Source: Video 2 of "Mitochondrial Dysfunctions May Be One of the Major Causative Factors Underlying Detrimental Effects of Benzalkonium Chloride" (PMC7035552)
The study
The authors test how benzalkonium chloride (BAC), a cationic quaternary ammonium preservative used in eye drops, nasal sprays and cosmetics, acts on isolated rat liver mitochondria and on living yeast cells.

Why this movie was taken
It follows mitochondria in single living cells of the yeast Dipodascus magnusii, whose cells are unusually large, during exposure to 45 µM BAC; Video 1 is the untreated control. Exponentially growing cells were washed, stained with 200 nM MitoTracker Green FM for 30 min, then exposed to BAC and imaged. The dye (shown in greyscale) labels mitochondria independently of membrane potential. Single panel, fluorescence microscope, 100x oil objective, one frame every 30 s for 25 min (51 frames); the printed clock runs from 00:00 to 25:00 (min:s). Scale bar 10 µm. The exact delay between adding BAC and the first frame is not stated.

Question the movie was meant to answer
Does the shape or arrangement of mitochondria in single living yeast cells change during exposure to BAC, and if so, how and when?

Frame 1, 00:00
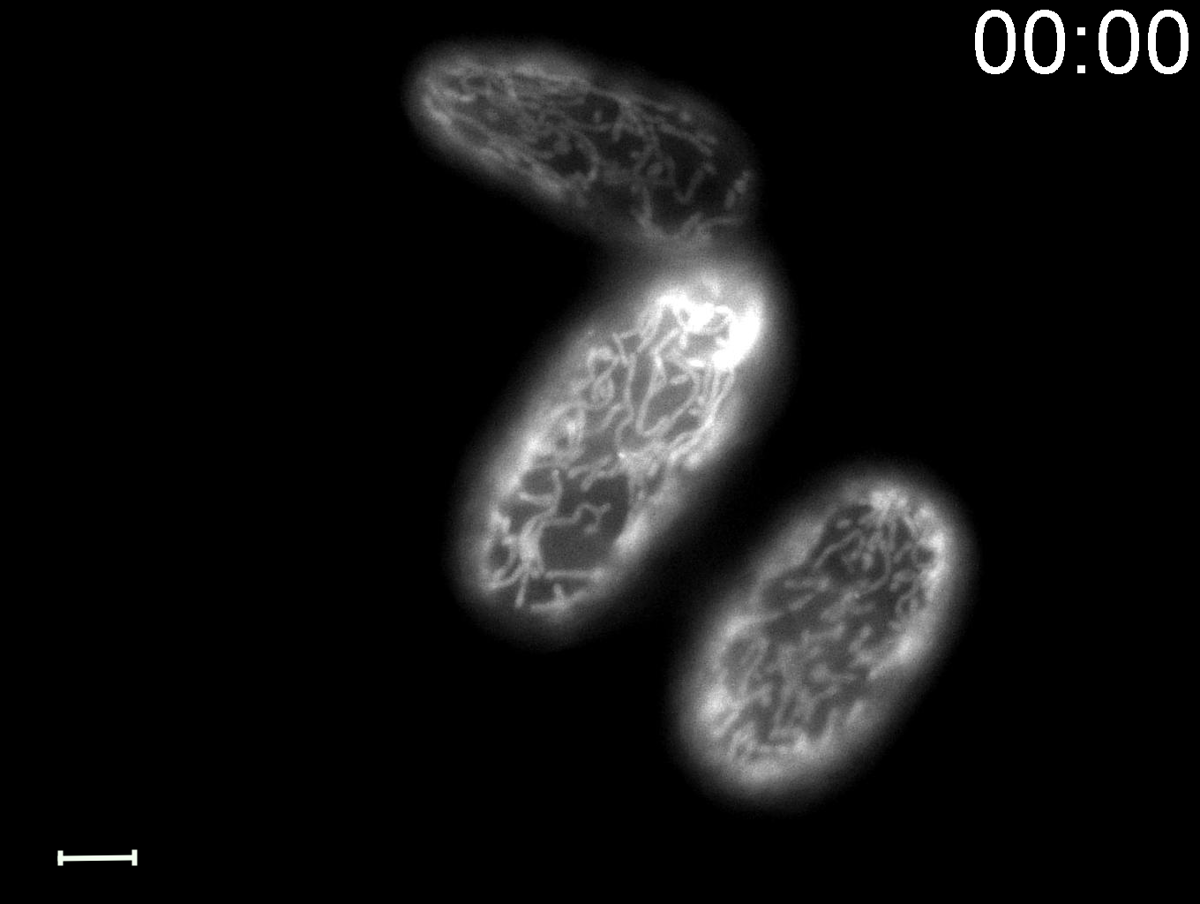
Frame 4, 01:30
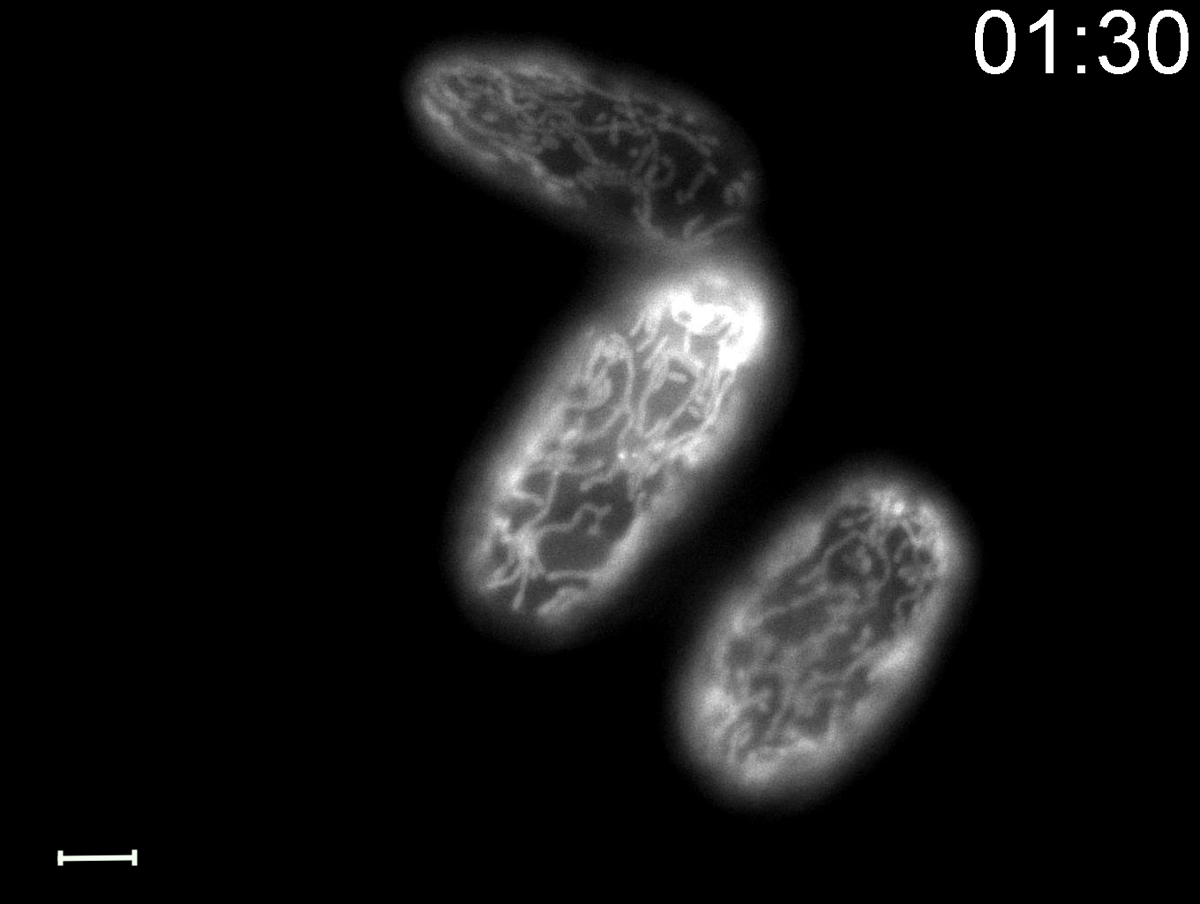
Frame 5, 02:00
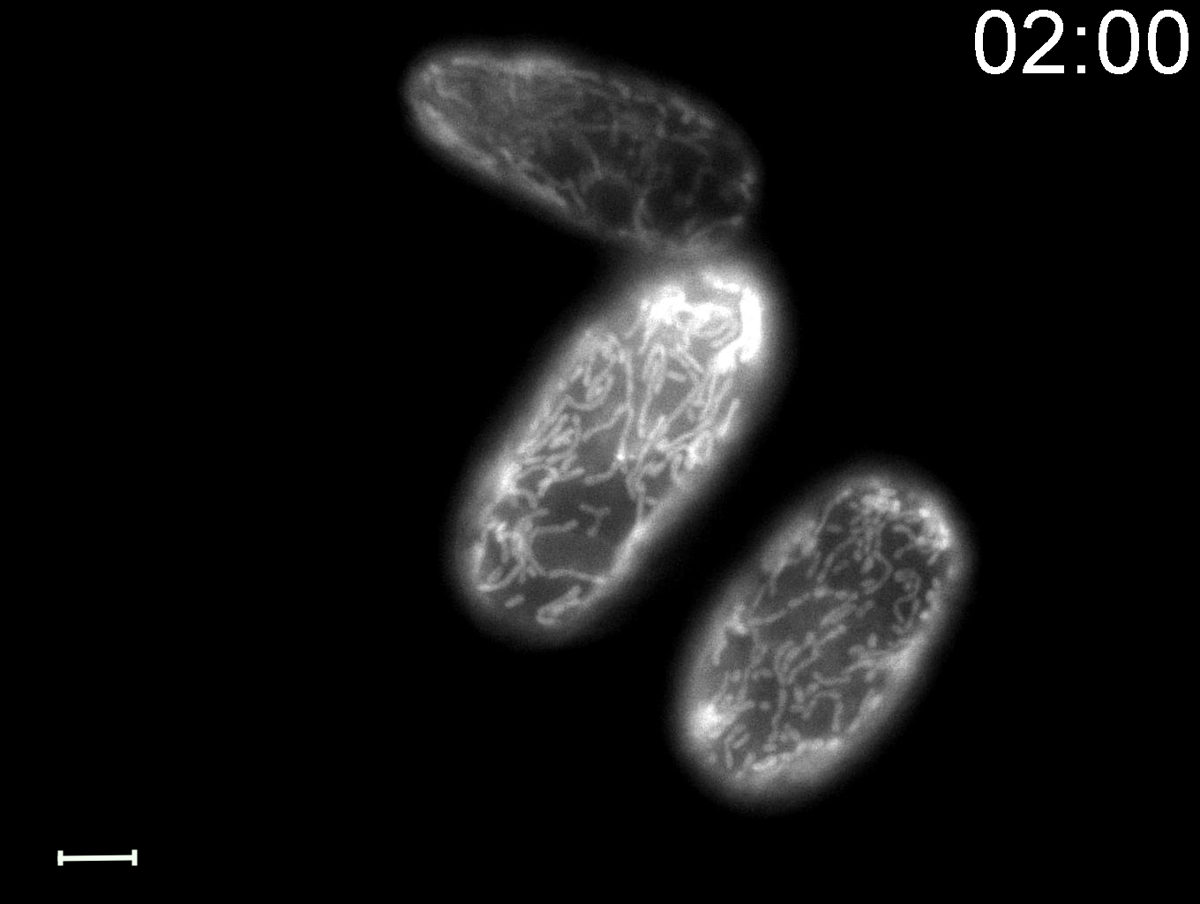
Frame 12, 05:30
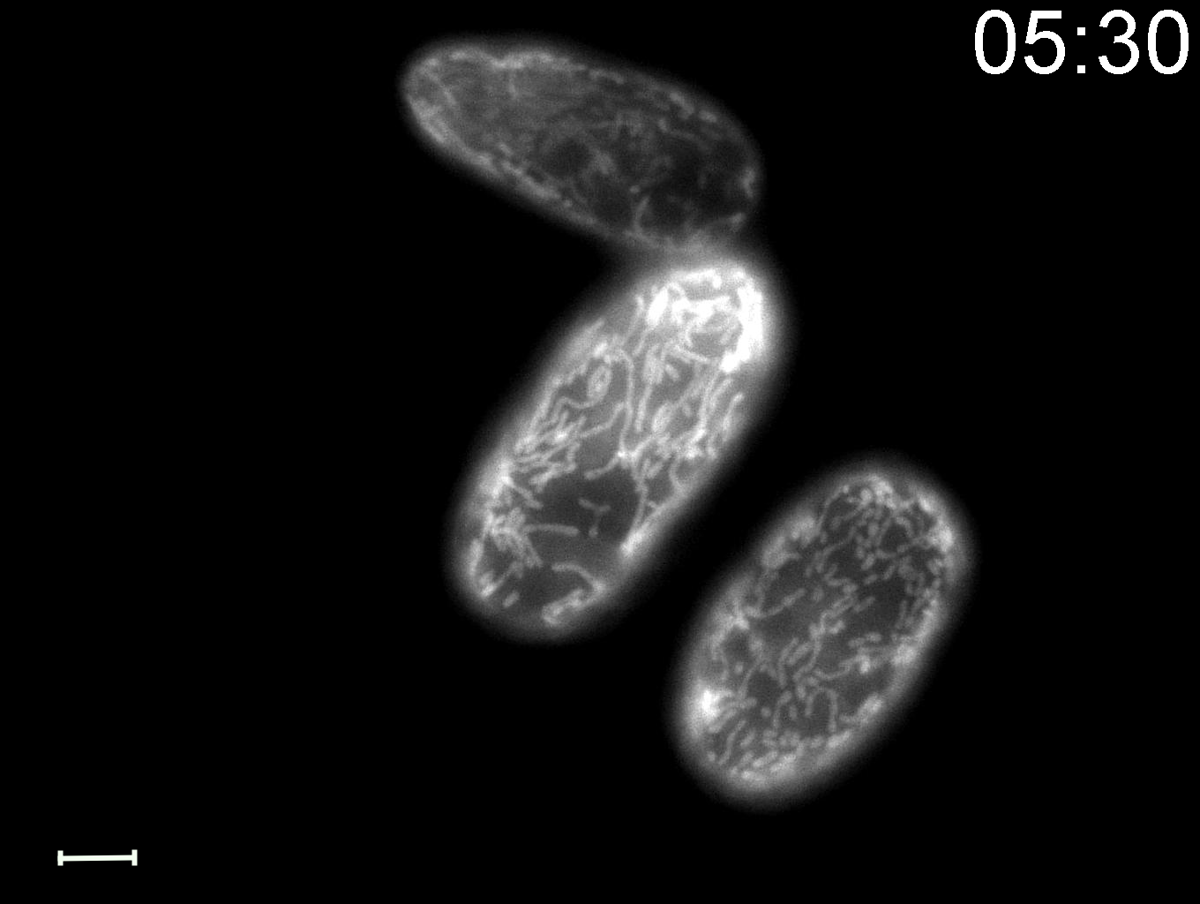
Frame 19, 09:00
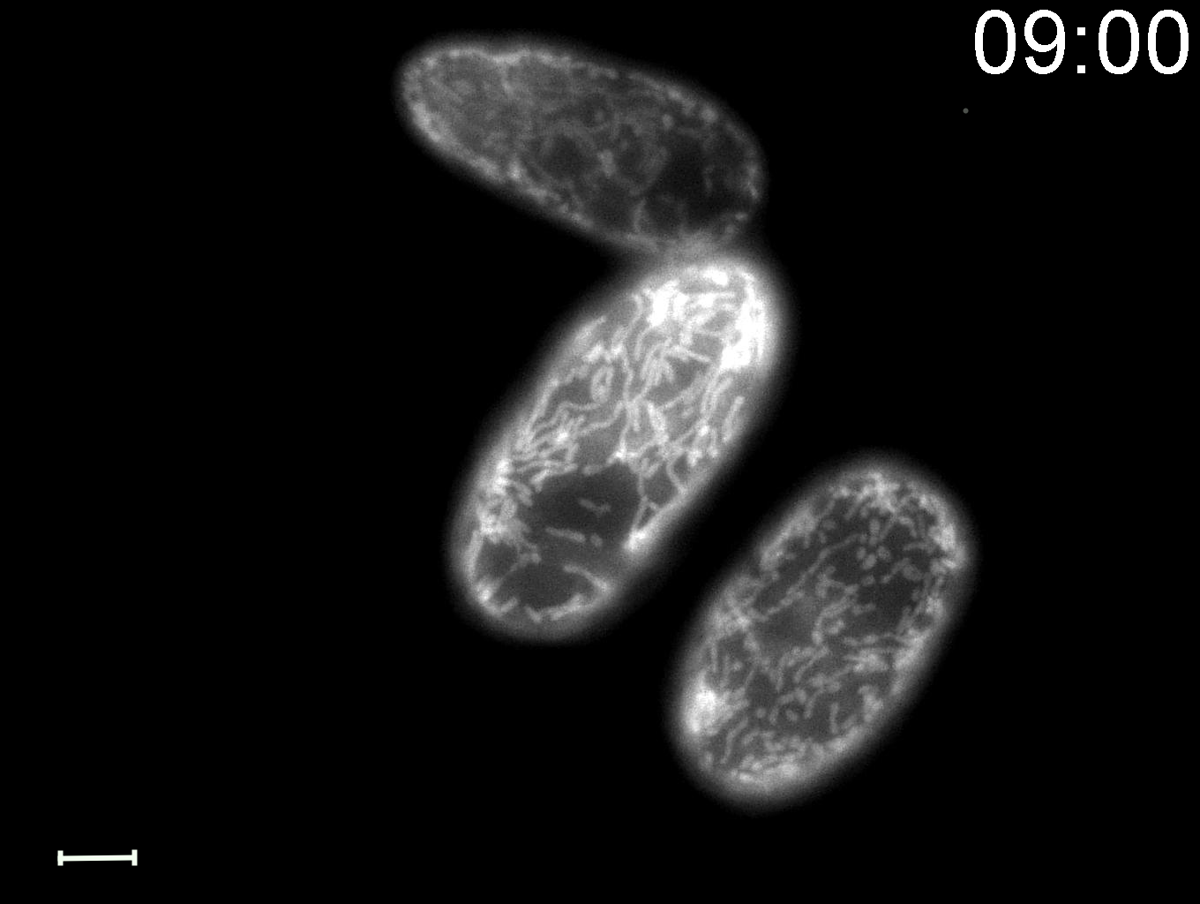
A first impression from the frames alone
A mitochondrial fork is held in place before, during and after its parent tubule is cut away. Frames: the V-shaped piece over the dark space appears to be the branch point of the forked tubule at 00:00. The arm to the side cluster is lost by 02:00, the stem thins to a bead that detaches by about 08:30, and the fork stays within roughly a micrometre for 25 min. The notes treat the 'rod over the vacuole' and the 'forked remnant' as separate objects. The later forked piece lies nearer the flank cluster and is probably another mitochondrion. Because the fork was fixed while neighbours still moved, its immobility need not come from BAC stiffening the cytoplasm. Inference: a local anchor, to the cortex (Num1-like in budding yeast) or the vacuole surface, sits at the branch point, and the tubule is trimmed around it. Late arrest may then have two components: mitochondria anchored from the start and mitochondria immobilised later.

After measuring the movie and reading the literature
Mitochondrial fork stays put while its arms detach
In one yeast cell exposed to a preservative, one forked mitochondrion stayed within about 0.4 micrometres for 25 minutes while tubes that had been joined to it broke off and drifted away by several times that distance, which suggests that something local, not yet identified, held it.

First, the limits. This is one fork in one cell. The movie starts with BAC already present and has no membrane or vacuole marker, so what holds the fork cannot be tested here. Tests on branch points in general came out against a wider claim.

The object is real and continuous. A tubule leaves the side cluster of the middle cell, runs over the dark space and ends in a three-way fork. Between 01:30 and 02:00 the arm to the cluster breaks: intensity in the gap falls to background and stays there. The microscope was refocused at that moment, but the rod left behind then travels on its own, so the break is real. The stem thins and its bead comes free by 08:30, meets the end of the rod about a minute later and moves on with it.

The fork stays within 0.37 µm for 25 minutes after correction for drift. In the 3.5 minutes after the break it moves 0.1 µm or less, while the rod tip moves 1.2 µm and the bead and a nearby tubule tip about 0.5-0.6 µm. In that window none of 69 other tracked patches is stiller, and it is the stillest of 126 branch points in the three cells. Test shifts were recovered within 0.1 pixel.

Several results weaken the claim. In the 90 seconds before the cut the fork is quieter than average but not exceptional: 7 of 45 patches are stiller, and with another drift estimate it sits mid-range. Without drift correction 17 of 69 patches move less in f5-12. Late in the movie other pieces are as still (12 of 139 patches at <=0.15 µm), so late stillness says little. Branch points in general move, median 0.51 µm, and the whole V is equally still, so nothing places an anchor at the branch itself.

The neighbours' movement excludes general stiffening as the cause of the early stillness. Local holding is the best reading, at about 0.7, but a tether, adhesion, or wedging over the vacuole would look alike, and chance selection of the least-moved piece remains possible. A local effect of BAC is not excluded. The control shows no comparable event but is a weak comparison.

The source paper reports only loss of the reticulum, in text and Figures 9-11. Stable cortical anchors linked to division are known in budding yeast. What remains new is a single unlabelled example in another yeast.

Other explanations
(1) Local wedging or non-specific adhesion between vacuole and plasma membrane, perhaps promoted by BAC (a form of local holding). For: it lies over the dark, presumably vacuolar, space; BAC is present from frame 1; a second V at (532,556) becomes still only later (0.55 µm over f17-51). Against: rod and bead slide micrometres over the same space, so the wedge must be very local. About 0.3.

(2) General stiffening or arrest. For: median patch excursion falls from 0.50 µm (f5-12) to 0.37 (f33-44) and 12 of 139 patches are then <=0.15. Against: neighbours move through f22. As cause of the early stillness 0.1; it may well explain late stillness of the fork, so the later part of the 25 min is weak evidence for an anchor.

(3) Chance or absence of force: the least pushed piece, no anchor. For: chosen for stillness out of many; only 1 of 126 branch points; 7 of 45 patches stiller before the cut. Against: the equally free bead moves after detaching. About 0.2.

(4) Camera pattern, frozen frames or drift: rejected; the fork follows the stage jump, frames differ throughout, its shape changes. <0.02.

(5) Arm lost only by refocusing: rejected by the rod's later travel. <0.05.

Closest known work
Nearest, opened: PMC11883241. Budding yeast MECA (Num1) forms three to five stable, little-moving cortical clusters that anchor mitochondria to plasma membrane and ER, and promotes division. Same: a fixed mitochondrial site alongside division. Different: labelled anchor, other species, no BAC, no single fork followed through cuts in the passages read. Left as new: one unlabelled example in D. magnusii under BAC.
PMC5766657 (opened): review of Num1, Mmr1, Mfb1; mitochondria anchored and immobilised at poles; num1 loss impairs fission.
PMC3654481 (opened): division at ER contacts; ERMES goes to one of the two new tips, which separate within 15-60 s. No fixed fork in the passages read.
PMC6829665 (opened): Num1 homologue Mcp5 tethers mitochondria at the cortex in meiotic fission yeast.
PMC7830518 (opened): same yeast under oxidant; mitochondria called freely moving; no anchored pieces in the passages returned.
PMC7902011 (not opened, seen): vCLAMP contacts in Candida, the vacuole alternative.
PMC5626545: unavailable.

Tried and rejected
Camera or splice artefact. Focus-only arm loss. Two objects mistaken for one. Anchor at the branch point: not supported, all parts of the V equally still. Branch points as anchored class: came out against, median 0.51 µm, 2 of 126 at <=0.15 including the fork. Control fixed-template candidates proved on viewing to be different mitochondria passing through; a control bead near (507,548) stays nearby for most of the movie but cannot be compared fairly through focus jitter. In a check the frame-5 'FORK' entry picked up the rod tip and was discarded. The second V near (532,556) becomes still only later, so it is not a second early case.

